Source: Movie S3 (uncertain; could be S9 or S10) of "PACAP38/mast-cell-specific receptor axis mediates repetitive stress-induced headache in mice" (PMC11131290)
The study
The authors expose male mice to restraint stress (1 h/day for 3 days) or inject the neuropeptide PACAP38 into the dura mater, in wild-type and MrgprB2-deficient (KO) mice, and test headache-like behaviour and the activity of trigeminal ganglion (TG) sensory neurons.

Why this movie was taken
It shows one intact TG in a live, anaesthetised mouse, exposed by surgery. Almost all primary sensory neurons express the calcium indicator GCaMP3 from the Pirt promoter (green, brighter when calcium rises). If it is S3: stressed KO mouse, the day after the last stress session, no stimulus. If S9: stressed KO mouse, 0.4 g von Frey filament applied to facial skin. If S10: unstressed wild-type control, capsaicin injected into facial skin. Single panel, 5x objective; 15 frames, no clock or scale bar. The methods give about 4.5 to 8.79 s per frame; the interval in this file is not stated.

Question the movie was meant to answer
Which TG neurons, and how many, change their calcium signal during the recording, and when?

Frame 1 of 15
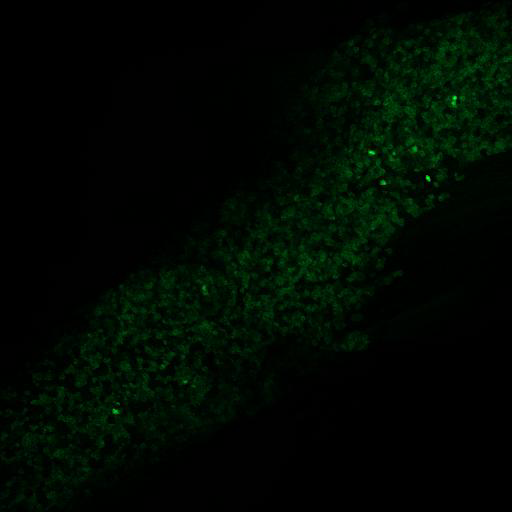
The trigeminal ganglion houses the cell bodies of the sensory neurons that serve the face and the dura. Each neuron sends one axon branch to the periphery and another to the brainstem, so a spike started by touch, heat or inflammatory signals can also invade the soma, open voltage-gated calcium channels and raise cytosolic calcium. GCaMP3 reports that rise, although at several seconds per frame it blurs spike trains and may miss brief ones. In the paper's hypothesis, stress-released PACAP38 activates dural mast cells through MrgprB2, and their mediators sensitise nearby nerve endings. Depending on which movie this is, the recording tests spontaneous firing without the receptor, its response to facial touch, or a capsaicin response in an unstressed control.

At the start the ganglion is mostly quiet: thousands of somata packed along its length share a low, even GCaMP3 baseline. Roughly eight or nine scattered neurons stand out, several loosely grouped in one half of the ganglion and a few isolated in the other. They have high calcium or unusually strong indicator expression; some could be spontaneously active, others injured and calcium-loaded after surgery. One frame cannot separate these, but a rise or fall later would. No stimulus response can be claimed yet.

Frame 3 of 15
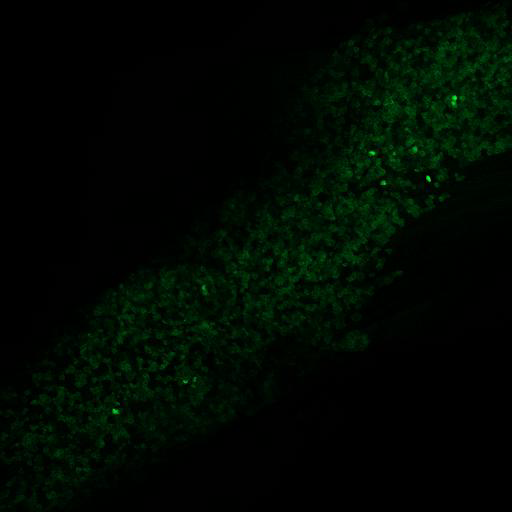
The ganglion as a whole stays quiet, but two neighbouring neurons in the sparser half raise their calcium one after the other with no stimulus marked. The small neuron that was already bright at the start gains about two thirds in signal at frame 2, then begins to fall by frame 3. As it falls, a second soma beside it, barely visible until now, rises several-fold above its surroundings. The tissue is almost motionless over these frames and the neighbours hold their level, so focus is a poor explanation. Each neuron has probably fired a spontaneous burst that opened voltage-gated calcium channels in the soma. Whether one drove the other, or both share an input such as a disturbed patch of dura or skin, cannot be told.

The other neurons that stood out at the start remain bright. In dorsal root ganglion neurons in vivo, GCaMP3 signals summate when stimuli come every 2 s (PMC5106201), so a burst leaves a signal lasting seconds. Brightness that persists for two frame intervals, about 9 to 18 s if the methods apply, therefore favours lasting high calcium, tonic firing or strong indicator expression over a single brief burst. Nothing yet resembles a coordinated response to touch or capsaicin.

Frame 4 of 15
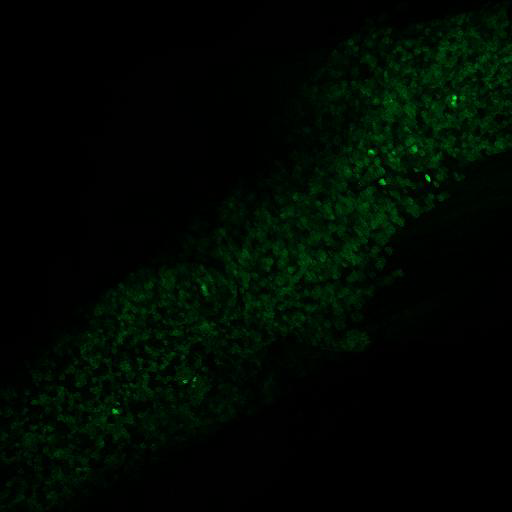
The ganglion still shows no group of neurons rising together, but the neighbouring pair in the sparser half remains active. The second neuron of the pair holds the calcium level it reached a frame ago, so its rise has persisted for two frames and is more than a flicker. The first neuron stays above its starting level while its signal declines slowly from its peak. Slow decay over several seconds fits a soma clearing calcium after a burst, or firing that is tapering off. No stimulus has been marked, so this is spontaneous activity as far as the movie shows.

One of the loosely clustered neurons looks fuller and about half brighter than a frame ago. A calcium rise is possible, but that half of the ganglion has moved slightly and several somata there look blurred and broadened, so breathing or a focus change could explain it equally well. It would need to keep rising, or to decay while its neighbours stay steady, to count as activity. The other standing neurons persist.

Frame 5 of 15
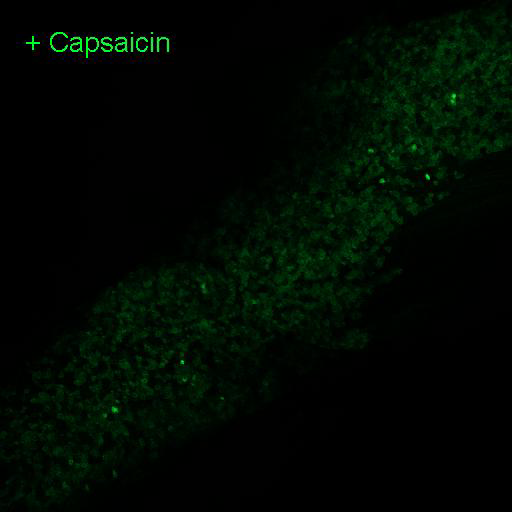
Capsaicin is now marked as applied, so this is most likely S10, the unstressed wild-type control, although the label names the drug and not the animal group. Capsaicin opens TRPV1 channels on nociceptor endings in the facial skin. The inflow of cations depolarises the endings, and the resulting spikes travel to the ganglion and raise calcium in the soma.

About ten small somata light up together in this frame, against thousands that stay at baseline. Nearly all lie in the half that had fewer bright cells, with several toward its margin and far end, and one lies near the middle of the ganglion. The strongest is a compact neuron close to the existing pair, whose signal rises about tenfold above its surroundings. Such a synchronous, regionally grouped rise is what facial afferents supplying one injected patch would produce, and small somata would fit TRPV1 nociceptors. The injection also seems to disturb the preparation: the whole ganglion shifts by a fraction of a soma width and its baseline dims by about a tenth, so a changed focal plane could reveal some of these cells.

The pair that fired before the drug continues to fade. One clustered neuron in the other half loses about 40% of its signal and others dim slightly, which could also be focus. The new signals need to decay independently of the tissue to count as responses.

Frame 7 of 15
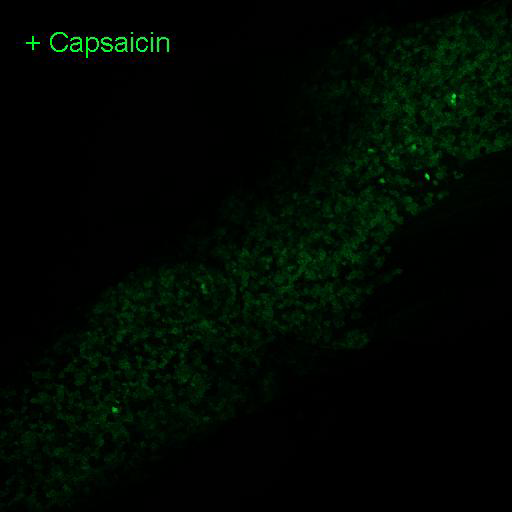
The synchronous response that came with the capsaicin label is already nearly over. The compact neuron falls to about a third of its rise in one frame and is close to baseline by now, and the other small somata that lit with it are back at baseline or reduced to a trace after a single frame. The tissue held almost the same position and texture while they faded, and the standing bright neuron nearby stayed steady, so loss of focus does not explain their disappearance. Brief calcium transients are the better reading: the spikes stopped and calcium pumps in the plasma membrane and endoplasmic reticulum cleared the somata within a frame or two, roughly 5–18 s if the methods' interval applies. One soma at the margin of that half brightens again at frame 7, and another soma there lights for the first time, so a little firing continues.

The pair that was active before the label also sinks steadily toward baseline. Its decline began before the injection and spans several frames, which fits slow calcium clearance after spontaneous firing.

In explanted sensory ganglia, capsaicin signals stop in many neurons while the drug is still present, as TRPV1 desensitises (PMC7961361), and that could shorten firing here. The needle or swelling of the skin could instead have briefly excited mechanosensitive endings. No neuron shows a new, lasting rise.

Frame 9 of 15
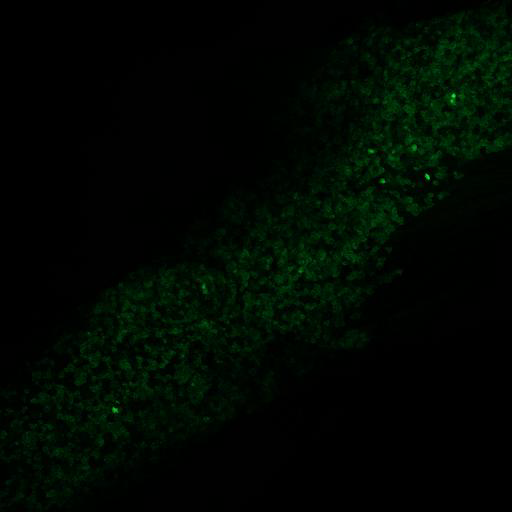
With the capsaicin label gone, the ganglion is close to its resting pattern. The compact neuron and the small somata that lit with it have not fired again in these two frames, and the pair active before the label has now reached baseline. The label, shown for four frames, probably marks the injection, so capsaicin should still be in the skin. Continued silence in those cells would fit TRPV1 desensitisation, capsaicin reaching few endings, or a response to the needle rather than the drug; these frames cannot separate them.

Isolated somata still fire. One in the middle of the ganglion nearly doubles its peak brightness at frame 9 while the tissue is almost motionless and its neighbours hold their level, so a short burst with a calcium rise is likely. A small soma near the margin of the sparser half, which lit at frame 7 and dropped at frame 8, is bright again at frame 9, as repeated short bursts would produce. Two clustered neurons dip slightly at frame 8 and recover; changes this small are within what slight tissue movement could cause. There is still no broad or sustained recruitment.

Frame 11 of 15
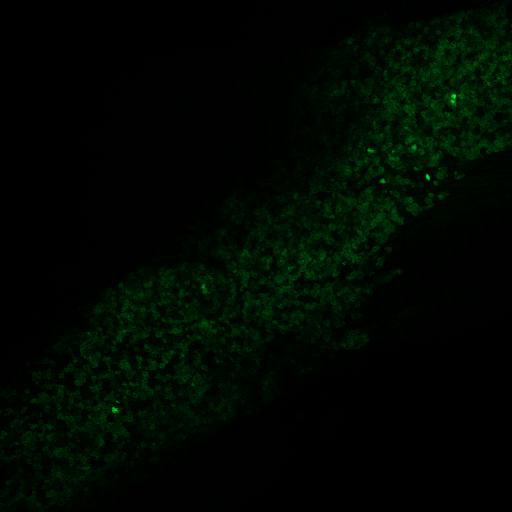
The ganglion remains near rest, with no sign of delayed group recruitment by capsaicin. The soma in the middle of the ganglion that brightened at frame 9 is back at baseline by frame 10, so it fired briefly at most.

One small soma in the sparser half roughly triples its signal above its surroundings at frame 10, showing as a ring, and is back at baseline by frame 11. A ring fits GCaMP3 filling the cytoplasm but being largely excluded from the nucleus. The tissue does not move measurably over these frames and the neighbouring somata keep their brightness, so a short burst of spikes is more likely than a focus change, although a single frame gives no time course.

The standing bright neurons, including the close pair in the other half, vary only slightly; one clustered neuron that had dimmed when the label appeared has partly recovered. Their persistence through the drug period makes a capsaicin-driven signal unlikely and fits strong indicator expression or lasting calcium load. If capsaicin is still in the skin, its endings are recruiting few visible somata, one at a time.

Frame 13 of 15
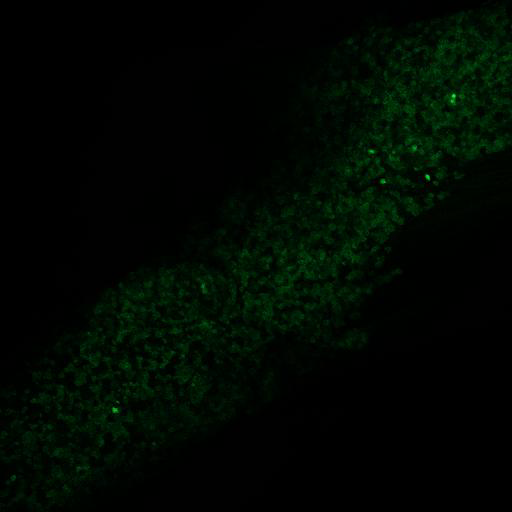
The ganglion is still near rest as a whole, but a few somata near the far end of the sparser half brighten within these two frames. At frame 12 a small soma close to the isolated standing neuron roughly doubles its signal above its surroundings and is back at baseline by frame 13. At frame 13 a soma near the far tip of that half rises several-fold from a very low baseline, the clearest late event so far. In the same frame the margin soma that lit at frames 5 and 7 brightens a third time, and a nearby spot is weakly raised. The tissue is nearly still, so short spike bursts that open somatic calcium channels are the likeliest cause. The repeated rises of the margin soma point to intermittent firing of one afferent, although movie data alone cannot say whether capsaicin, the needle or spontaneous activity drives it.

In the cluster, a tiny point next to one of the standing bright neurons is brighter at frame 12 and fainter at frame 13. It had flickered similarly before the drug, so it is weak evidence for a response.

The standing bright neurons barely change. The absence of wider recruitment continues to fit few active TRPV1 afferents or desensitised endings, although firing too weak for GCaMP3 to report remains possible.

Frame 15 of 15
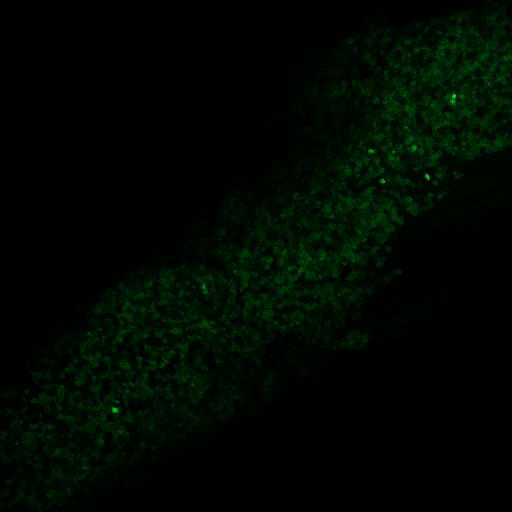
The ganglion ends the recording near rest, with only isolated activity and no late group recruitment by capsaicin. The soma at the far tip of the sparser half that brightened at frame 13 has dropped by about two thirds at frame 14 and is back at baseline at frame 15. This decay over two frames, in still tissue, resembles that of the compact neuron and fits a short burst followed by calcium clearance. The soma in the middle of the ganglion that fired at frame 9 brightens again at frame 15, more weakly, so it may be firing intermittently. The standing bright neurons are still there, and their slight variations are not clear evidence of firing.

Over the whole movie, the best candidate for a response is the group of about ten small somata that lit together when the capsaicin label appeared, led by the compact neuron and nearly all over within a frame or two. Their grouping in one half fits a patch of facial skin, and so small a number is compatible with unsensitised afferents in an unstressed control. Two neighbouring neurons had already fired before the label, so some of the activity in this ganglion is spontaneous. This movie alone cannot show that stress or MrgprB2 would change these numbers, nor whether the grouped neurons responded to capsaicin or to the needle.

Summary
Trigeminal somata report peripheral firing when invading spikes open calcium channels and brighten GCaMP3. The capsaicin label identifies this movie most likely as S10, the unstressed control, although the frames do not show the animal's group. At the methods' 4.5–8.79 s per frame, it lasts about 63–123 s.

Before the label (frames 1–4), thousands of somata stay at baseline and several neurons stand bright, but two neighbouring neurons in the sparser half fire in turn. The first peaks at frame 2 and the second at frames 3–4, in nearly motionless tissue; both then decay to baseline by about frame 9. The label spans frames 5–8, starting at about 18–35 s. At frame 5 about ten small somata brighten together, nearly all in the sparser half. Most are back at baseline at frame 6; the strongest, a compact neuron, fades to a trace at frame 6 and is close to baseline at frame 7. Later activity is isolated and brief, and no broad or lasting recruitment follows.

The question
The movie answers it partly. At least two neurons show calcium transients before capsaicin. About ten more rise between frames 4 and 5 and are nearly all over by frame 7. Single somata then brighten at frames 7, 9, 10, 12, 13 and 15; some repeat, including a margin soma at frames 5, 7 and 13 and one in the middle of the ganglion at frames 9 and 15. About seven other bright neurons stay visible to frame 15; one, in the cluster, loses about 40% at frame 5 and partly recovers.

The ganglion shifts and dims by about a tenth between frames 4 and 5, so a new focal plane could have helped reveal cells. It then stays almost still while those cells go dark, which favours real transients. Two other capsaicin recordings from the same paper show no comparable burst of somata in a single frame. The frames cannot give the cause or a complete count: each event lasts only a frame or two, only one layer is seen, and there is no vehicle injection to separate drug from needle.

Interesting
1. Two close neighbours fire one after the other before the drug. Confidence in the transients is high, in a shared cause low. In the trigeminal ganglion, dye coupling between neurons is about 2% in control mice and about 13% in an itch model (PMC8909456), so coupling is possible but unlikely here; shared input or chance are alternatives. Faster imaging, dye transfer and carbenoxolone would test it.

2. The somata that light with the label are grouped in one half and are silent again within a frame or two. They may supply the injected skin and stop as TRPV1 desensitises, or they may have answered the needle. In explanted sensory ganglia, many capsaicin signals cease while the drug is still present (PMC7961361). Confidence in the grouping is fairly high, in the cause low. A vehicle injection, a TRPV1 blocker and retrograde tracing from the patch would separate these.

3. Most of the lasting bright neurons are loosely grouped in the other half and take no clear part in the response. They may share surgical damage, a peripheral territory or high indicator expression. The grouping is fairly clear, though few cells are involved; its cause is unknown. ATF3 staining, retrograde tracing and silencing their axons with lidocaine would distinguish these.

